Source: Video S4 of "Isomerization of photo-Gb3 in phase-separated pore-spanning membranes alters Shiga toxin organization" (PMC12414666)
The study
The authors build artificial lipid bilayers (no cells) over a porous substrate with 3 µm wide pores. The membranes are DOPC, sphingomyelin, cholesterol, 20 mol % photo-Gb3 and 1% ATTO655-DOPE. Photo-Gb3 is the toxin's receptor glycolipid carrying an azobenzene group, switched from trans to cis by UV-A (365 nm) and back by blue light (435–460 nm). They test how receptor shape affects membrane organization and bound Shiga toxin B subunit (STxB).

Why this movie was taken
It is a zoom on membrane-bound STxB during one illumination cycle (UV, then blue). Confocal time-lapse, single panel. The green signal is taken to be Cy3-labelled STxB (300 nM, unbound protein rinsed off); the file itself does not label the channel. The round areas are freestanding membranes over the pores; between them the membrane lies on the support. The printed clock runs from 0.00 to 27.10 min, about 6 s per distinct image; most images appear twice. Exact irradiation times are not given for this file. Scale bar 3 µm.

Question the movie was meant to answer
How is STxB distributed on the freestanding membranes over time, and does UV or blue light affect it?

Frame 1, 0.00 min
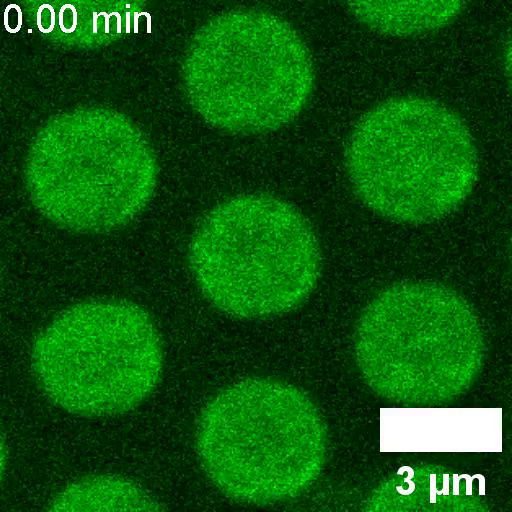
The system is a cell-free model of the first step of Shiga toxin entry, in which the toxin's B subunit grips a glycolipid on a fluid membrane. STxB is a ring of five identical subunits. From other work, each subunit has three Gb3-binding sites, so one pentamer can gather many receptors beneath it, and bound pentamers cluster and favour ordered sphingomyelin- and cholesterol-rich membrane (PMC2705791). Here the receptor is photo-Gb3. Its trans azobenzene is straight and should pack well with neighbouring lipids, whereas UV makes a bent cis form that should loosen packing until blue light reverses it. The sugar headgroup should stay available throughout, so the test is whether changing the receptor's buried tail reorganizes the protein above.

At the start, presumably with photo-Gb3 mostly trans, STxB covers every freestanding membrane almost evenly. The grainy signal looks like detector noise, and the faint brighter arcs near some rims are too weak to call domains. Pentamers are therefore not segregated into patches this microscope can resolve, though smaller clusters could exist. The supported membrane between pores gives only about a third of that STxB signal, although the lipid dye, recorded in a wider view of the same experiment, is brighter there than over the pores. Lipid is therefore plentiful on the support; less bound STxB or quenching that hits Cy3 more than the lipid dye could explain the difference, and this channel cannot separate the two.

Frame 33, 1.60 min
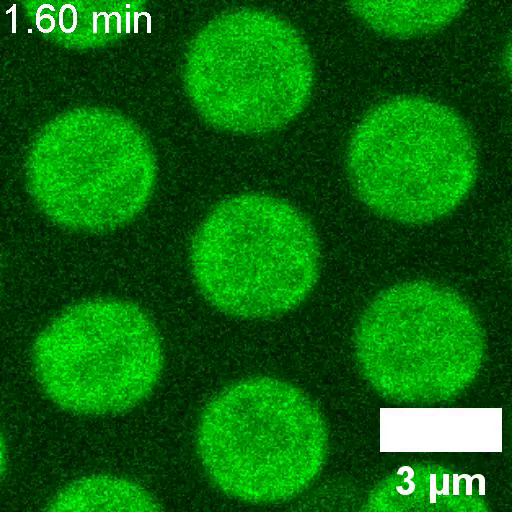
STxB stays spread across the freestanding membranes, with no lasting patches, while its signal climbs by about a quarter on all of them over a minute and a half. The supported membrane brightens by about a fifth at the same time, so STxB is not moving from the support onto the pores, and new binding is unlikely because free protein was rinsed away. The lipid dye recorded alongside does not brighten, which makes a shared focus change less likely too. A gradual gain in Cy3 brightness or in its excitation is the simplest cause. Less self-quenching, if crowded pentamers spread apart, is possible but cannot be tested here.

Faint bands and rim arcs on some membranes, clearest on the two left-hand ones, shift from image to image and barely exceed the noise. They could be small, mobile regions of uneven STxB density, as expected in a fluid bilayer, but they do not coarsen into stable domains. With no sign of irradiation yet, neither the brightening nor this texture can be assigned to photo-Gb3 switching; what is visible is that no large-scale reorganization has occurred.

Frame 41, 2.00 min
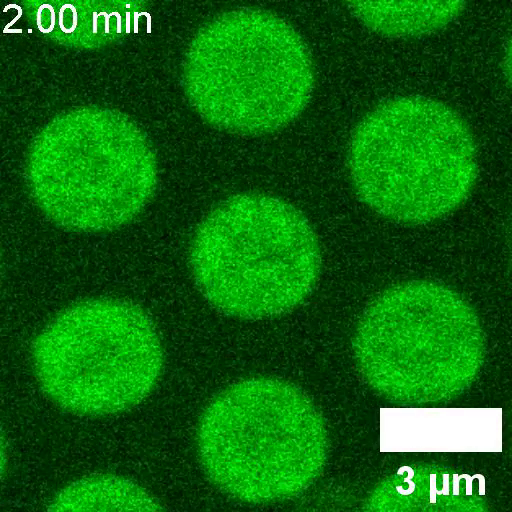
STxB remains spread over every freestanding membrane, and the earlier brightening has levelled off, so no sustained gain or loss of bound protein is evident over these 24 seconds. What continues is a faint texture, amounting to only about 5% variation in density. The oblique bands on the upper-left membrane fade, while the central membrane ends with a short, thin, dim streak near its middle that was absent a few images earlier.

If this texture is real, pentamer density is probably fluctuating and rearranging between images taken about 3 s apart. That is plausible in a fluid membrane: at an assumed diffusion coefficient of 0.1–1 µm²/s, bound protein would travel about 1–3.5 µm in that time, comparable to a pore's width. Small STxB-poor patches moving during the laser scan could also be drawn out into streaks, but slight membrane undulation or noise could give similar contrast. No patch persists or grows, so there is still no sign of stable phase separation or a clear light response.

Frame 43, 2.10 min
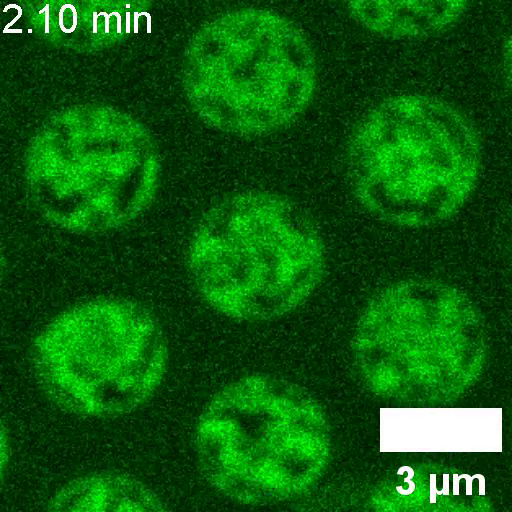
STxB abruptly loses its even spread: between two images 3 s apart, all the freestanding membranes break up into STxB-rich regions, mostly connected, and STxB-poor patches up to roughly a micrometre long. The breakup is already complete at 2.05 min, in the image carrying the disc that presumably marks the UV-A pulse. In the paper's two light-cycle movies that show only lipid and pore dye, apparently without labelled STxB, the pulse brings no such breakup. Bending photo-Gb3 beneath bound pentamers is therefore the likely trigger. Some small patches then fade or merge by 2.10 min, and contrast is already falling.

The lipid dye, recorded in a wider view of the same experiment, breaks up at the same moment and is depleted in the same patches as STxB. In earlier work STxB gathered in ordered membrane, but it bound the disordered phase when Gb3 carried a label on its fatty acid (PMC6899692). Cis photo-Gb3 may likewise carry pentamers into the disordered phase that such dyes usually prefer. Alternatively, cis receptors enlarge the membrane and it buckles, dimming both labels where it leaves focus.

STxB signal falls by about 15% on the freestanding membranes but hardly at all on the support, so bleaching cannot explain it. The lipid signal rises on most pores instead, which also argues against simple defocus; unbinding, quenching or altered packing remain possible.

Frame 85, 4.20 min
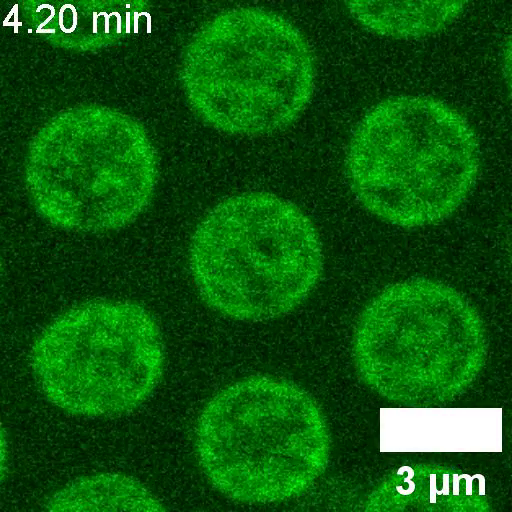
STxB partly spreads out again on the freestanding membranes. More than half of the contrast that the presumed UV pulse added is gone within about 20 s, leaving STxB-poor patches mainly near the rims, with the upper-right membrane keeping some longest. The recovery then stalls: for the rest of the interval the unevenness stays at more than twice its pre-UV level, as a mottling whose details keep changing. So a strong, brief disturbance gives way to a weaker, lasting one.

Fluid domains that were simply coarsening should leave fewer, larger patches, but here the largest ones mostly fade. Cis photo-Gb3 probably disturbs packing or membrane area abruptly, and lipids and pentamers then partly remix as tension relaxes or lipid exchanges with the supported membrane. Imaging light could also return some receptors to trans; no blue pulse is evident here.

A second, slower change runs alongside. STxB signal drops by about another fifth on the freestanding membranes while the support barely changes, and the interior dims more than the rim, so an STxB-richer edge emerges over about two minutes. Bleaching alone would not spare the support. The lipid dye also dims over the pores, by about a quarter, more than on the support. Membrane sagging away from focus as its area grows is a likely reason, with loss of STxB to the rim or into solution as alternatives. The pore dye stays inside, so the membranes remain sealed.

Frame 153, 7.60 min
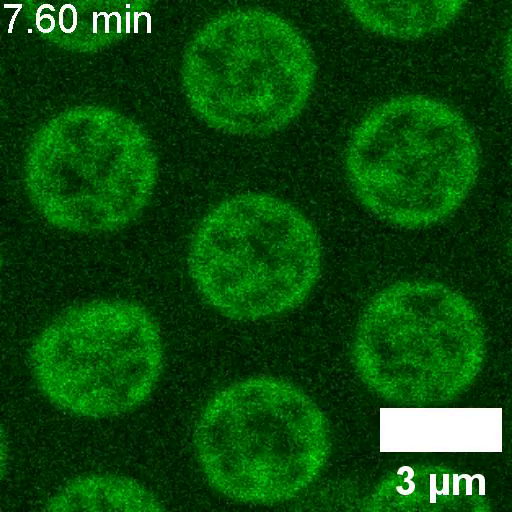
STxB does not return to its even pre-UV spread. Over these 3.4 minutes the freestanding membranes stay mottled, with STxB-poor patches of a few tenths of a micrometre up to roughly 1 µm. By 7.60 min these stand out somewhat more on several membranes, notably the bottom, upper-left and upper-right ones, while the lower-left stays smoother. The lower-left membrane also carries about 1.7 times as much lipid-dye signal as the others in the wider view, so it may differ in layering or height.

The pattern keeps changing without building toward one large domain: the small poor spot in the central membrane gives way to differently placed patches. Cis azobenzenes often last far longer than minutes in the dark, so photo-Gb3 probably remains partly cis and holds the lipids close to demixing, where small, mobile domains form and dissolve. Membrane undulation could add contrast.

STxB-richer rims persist on most membranes, although pore-edge curvature remains an alternative. STxB signal now falls by about a sixth, and nearly as much on the supported membrane, so here Cy3 bleaching is more likely than unbinding.

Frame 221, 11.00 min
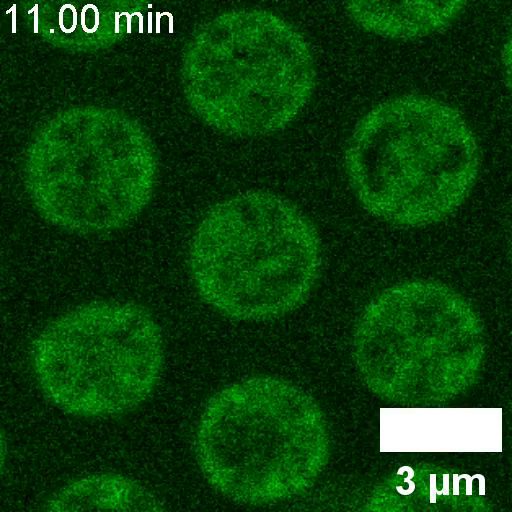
STxB seems to have settled into a restless steady state: almost nine minutes after the presumed UV pulse, the freestanding membranes are still mottled, but the pattern neither heals nor coarsens. STxB-poor patches keep forming and dissolving, and a membrane's pattern loses about half of its resemblance to itself within roughly half a minute. The upper-right membrane loses a distinct patch near its lower rim within about that time, and by 11.00 min has curved patches just inside its left and right edges.

This turnover fits a membrane held close to demixing, probably by remaining cis photo-Gb3. Domains deep in a two-phase region would be expected to merge into fewer, larger ones unless something, such as bound pentamers, blocked fusion. Undulation remains possible: the lipid dye in the wider view tends to dim in the same patches, as either shared lipid domains or membrane leaving focus would produce.

The STxB-richer rim outlasts the shifting patches inside it, which suggests that the pore edge itself sets it, through curvature or optics. Signal dims gradually on all membranes, as bleaching would produce, and nothing here indicates a blue-light response yet.

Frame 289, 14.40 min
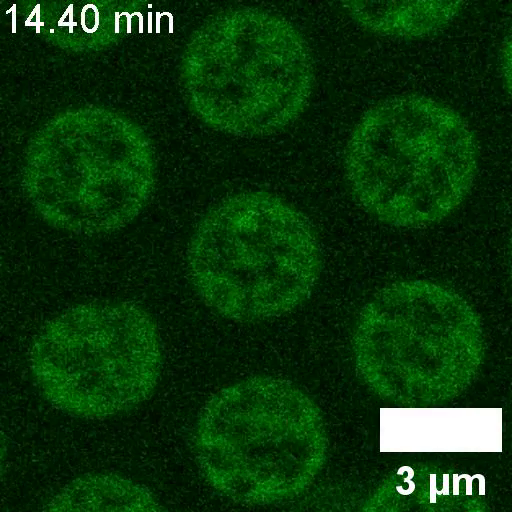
The STxB pattern is slowly strengthening, its contrast rising by about a tenth over these 3.4 minutes. The central membrane, fairly smooth at 11.00 min, has dark gaps by about 12 min and ends as a loose network of STxB-rich regions around poor patches. The upper-left membrane also becomes more clearly patterned, while the lower-left stays weaker.

Individual domains remain short-lived. On the upper-right membrane, the two patches near its edges give way to a broad poor area near the top, then several separate patches, then finer mottling. Their irregular, changing outlines suggest low line tension, as expected close to demixing, although movement during the scan could also distort them.

Because no new light pulse is evident, the slow gain probably reflects gradual lipid or pentamer reorganization while much photo-Gb3 stays cis. Dye-driven lipid oxidation during imaging, known to promote domains in other model membranes, is an alternative. Signal keeps dimming at a similar rate over pores and support, consistent with Cy3 bleaching.

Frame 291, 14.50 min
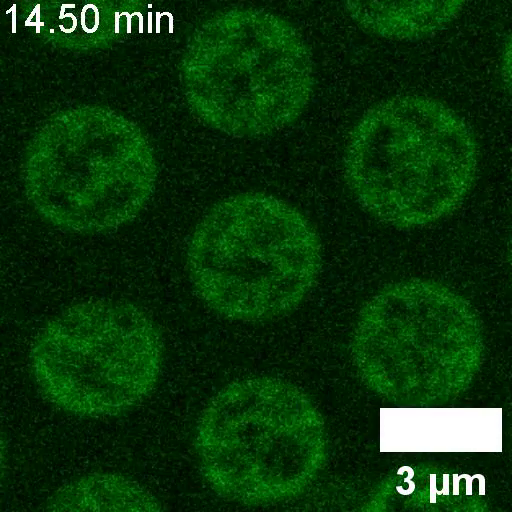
STxB keeps the strengthened pattern of the last note, and over these 6 seconds only the details rearrange. The central membrane loses its STxB-rich spot near the top, and its scattered poor gaps give way to a horizontal poor streak roughly 1 µm long. The top membrane briefly shows a sharper poor patch below its centre, which then blurs.

Some features last longer. The upper-left membrane keeps a rich central region flanked by poor patches, and the upper-right one keeps a poor area toward its left side, although both change outline. At the diffusion rates assumed earlier, a single pentamer could move more than a micrometre in this time, so random crowding should be erased. Persistent patches therefore suggest that lipids and pentamers are held together collectively, as in fluid domains, although membrane undulation remains possible. Overall signal and rim enrichment barely change, and no new light response is evident.

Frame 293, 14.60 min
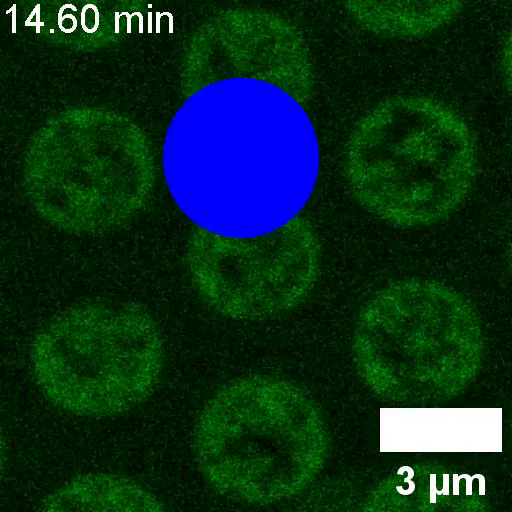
Blue light presumably reaches the membranes now. A second disc overlaid on the movie at 14.60 min fits the return pulse, and in the wider view of the same experiment the dye sealed in the pores loses about 60% of its signal in this one image, as a strong blue exposure would cause. The light should drive much of the cis photo-Gb3 back to trans, straightening the buried tails and letting the lipids pack more tightly. Isomerization itself takes far less than a second, so any delay would come from lipids and pentamers rearranging.

STxB does not regain its even spread, but its pattern is replaced at once on the unobscured membranes. The upper-right membrane shows sharp new STxB-poor gaps, and the bottom one gathers its small gaps into a broad poor area near its middle. Neighbouring images normally resemble each other closely; here the resemblance falls to about a third of its usual level, as only happened before at the UV pulse. Blue light may therefore remix the lipids briefly before they separate again, although an irradiation pause that the clock omits would also let the pattern turn over.

STxB signal drops by about 9–16%, more than on the supported membrane, and on the upper-right and bottom membranes the interior dims more than the rim. Cy3 bleaching, less stray light from the bleached pore dye, or a change in membrane height as the area shrinks are likelier than unbinding.

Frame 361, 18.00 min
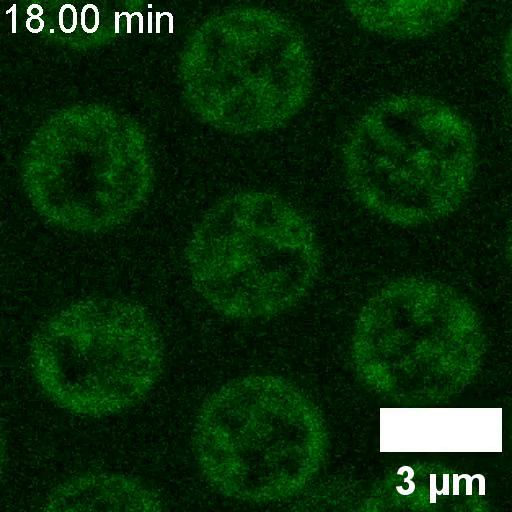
Blue light does not restore the even STxB spread seen before UV. Over the 3.4 minutes after the presumed pulse, all the freestanding membranes stay divided into STxB-rich regions and shifting STxB-poor patches. The pattern even gains ground: the lower-left membrane, long the smoothest, ends with a distinct poor patch toward its left side, and the upper-left one opens a broad poor area near its centre. The top membrane smooths for about a minute, then becomes patchy again, so local remixing is not lasting.

If most photo-Gb3 is back in trans, cis receptors alone no longer explain the unevenness. Straight receptors may pack into ordered domains, with pentamers gathering them, but the lipid dye in the wider view still tends to dim where STxB does, which does not fit ordered STxB domains that exclude the dye. Residual cis receptors, imaging-driven lipid oxidation or membrane undulation could also sustain the pattern. Because strengthening began before the pulse, it cannot be securely credited to blue light.

Most patches still change shape, but an STxB-rich spot at the lower-left rim of the lower-right membrane stays in place for well over a minute, to the end of this interval, suggesting local pinning or pore-edge curvature.

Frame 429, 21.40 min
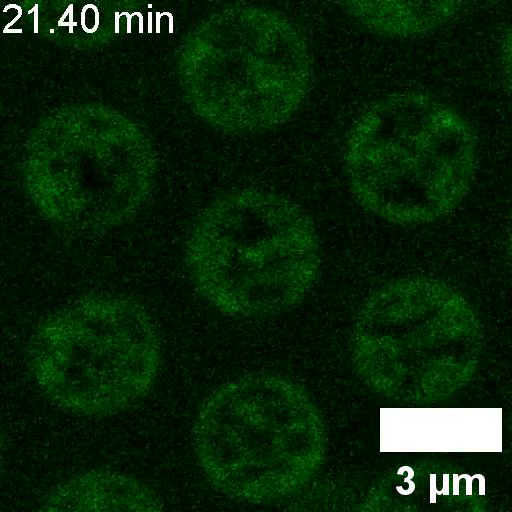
STxB stays unevenly spread nearly seven minutes after the presumed blue pulse, and the freestanding membranes neither remix nor gather their poor patches into one large domain. The upper-right membrane opens a broad STxB-poor patch at about 18.5 min, but it becomes curved gaps and then separate patches near the top, right and bottom. The lower-left membrane's distinct poor patch breaks into smaller gaps, while the central membrane ends with a new one near its top. Averaged over the membranes the contrast still edges up, by about a tenth, but the top membrane sharpens while the lower-left one weakens, so no single shared change after blue light accounts for it.

Poor patches mostly sit inside a continuous STxB-rich rim, so the richer phase may preferentially line the pore edge, confining the other phase, although optics or a sagging interior could exaggerate the rim. Low line tension would explain why patches stretch and divide so readily; the lower-right membrane's long streaks may also be drawn out by motion during scanning. Its former rim spot fades during this interval, so any pinning is temporary. Continued dimming still fits Cy3 bleaching.

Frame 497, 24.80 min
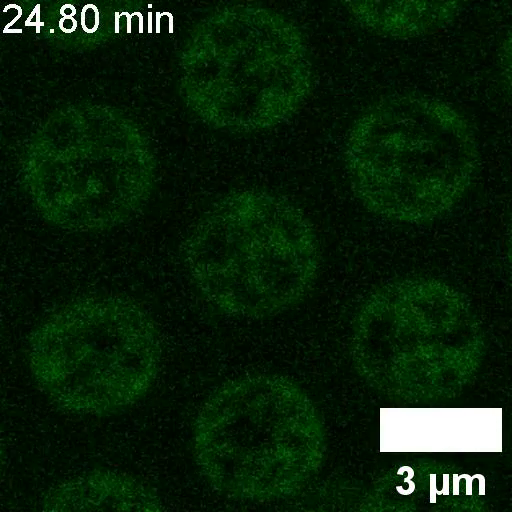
STxB stays unevenly spread ten minutes after the presumed blue pulse, with no trend toward either full remixing or one large domain. The freestanding membranes trade appearances: the lower-left one, smoother for much of this interval, ends with poor patches near its centre and right side, while the central one ends finely mottled after showing a broad poor area toward its lower right at 22.55 and 23.10 min. The upper-right membrane gathers a large poor area near its top by 23.65 min, then breaks it into smaller gaps.

Patches therefore grow to about a micrometre and are lost again within a minute or so. Freely fusing fluid domains in a 3 µm pore should meet and merge in roughly that time, so repeated growth and breakup better fits composition fluctuations near demixing, or membrane undulation, than blocked fusion. Switching the receptor back, if it was complete, has not brought back the even pre-UV spread. Signal keeps falling, probably through Cy3 bleaching, so the central membrane's weaker contrast need not mean remixing.

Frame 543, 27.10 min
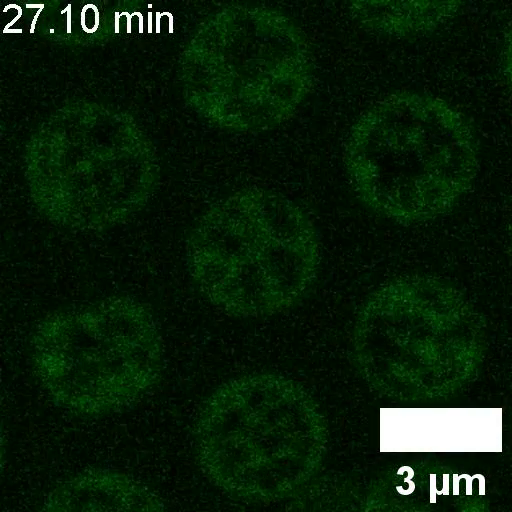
STxB remains unevenly spread to the end, more than twelve minutes after the presumed blue pulse, so one light cycle did not restore the even spread seen before UV. The freestanding membranes still follow separate courses. The bottom one breaks its broad STxB-poor area into several small gaps within an STxB-rich network, while the central one, weakly patterned at 25.95 min, ends with distinct gaps.

The upper-right membrane qualifies the last note's "lost within a minute or so": its interior stays largely STxB-poor for most of this interval, inside a continuous rim about twice as bright, whereas the other rims exceed their interiors by less than half or not at all. The poor area keeps changing outline and encloses small rich islands. Lipid domains with the rich phase lining the pore edge would look like this, but so would a membrane whose centre has moved out of focus, and the two cannot be separated here.

Overall, the clearest light-linked event is the abrupt breakup after UV, followed by the sudden reshuffling at the blue mark. The lasting pattern strengthened slowly, so its cause, whether slow lipid and pentamer reorganization, residual cis receptor or imaging-driven oxidation, remains open without an unilluminated control that carries STxB.

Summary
STxB, a five-subunit ring, crosslinks photo-Gb3 in a fluid membrane, so its pattern reports where receptor-bound pentamers gather. At 0.00 min, with receptors presumably mostly trans, STxB covers the freestanding membranes almost evenly, with only faint texture up to 2.00 min. At 2.05 min, when an overlaid disc presumably marks UV-A, every membrane breaks up between two images 3 s apart into STxB-rich regions and STxB-poor patches up to about a micrometre long. The lipid dye, in a wider view of the same experiment, breaks up too and is depleted in the same patches. More than half of the added contrast fades within about 20 s, but mottling at over twice the pre-UV level remains, turns over within about half a minute and slowly strengthens until about 21 min. At 14.60 min, presumably under blue light, the pattern is abruptly replaced, yet STxB stays unevenly spread to 27.10 min. STxB signal drops by nearly a third on the pores between UV and 4.20 min while the support barely changes, so bleaching does not explain that loss; later dimming is shared with the support and fits Cy3 bleaching.

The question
The movie answers partly. STxB starts nearly even (0.00–2.00 min) and ends in shifting regions about a micrometre or smaller. An effect of UV is well supported: all membranes break up together by 2.05 min, and the paper's two light-cycle movies showing only lipid and pore dye have no such breakup. Blue light probably has an effect, but not a reversal: the pattern at 14.60 min hardly resembles the one 3 s earlier, though an irradiation pause omitted by the clock could contribute, and the even spread does not return by 18.00 or 27.10 min. Pulse identities rest on the discs; bleaching of the pore dye at 14.60 min supports the blue one. Because STxB and the lipid dye dim in the same patches, the pattern is either shared lipid domains or membrane leaving focus; this movie cannot choose. Without an unilluminated STxB control or a trans-locked receptor, photoswitching cannot be fully separated from UV damage or imaging-driven oxidation.

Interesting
1. The UV response overshoots: strong breakup partly relaxes within about 20 s, then weaker patterning grows over minutes. A sudden change in membrane area or tension may come first and slower lipid reorganization later. The time course is clear, the mechanism a guess. Fast axial imaging with a tension-sensitive dye, with and without STxB, would test it.

2. STxB follows the lipid dye rather than excluding it, unlike its usual gathering in ordered membrane. A tail-modified receptor can take STxB into the disordered phase (PMC6899692), so the azobenzene tail may do the same; buckling is the alternative. Confidence is good for the overlap, low for the cause. An ordered-phase marker and imaging at several heights would separate them. The same imaging would show whether the STxB-rich rim, strongest on the upper-right membrane at 27.10 min, is a phase or a focus effect.

3. All membranes change together at each light mark but follow separate courses between them, so the pulses act as shared kicks and the patterns in between arise locally. Confidence is moderate. Correlate contrast across many pores, varying temperature, cholesterol and imaging dose, with oxygen scavenging to test oxidation and a no-light pause to test the clock.

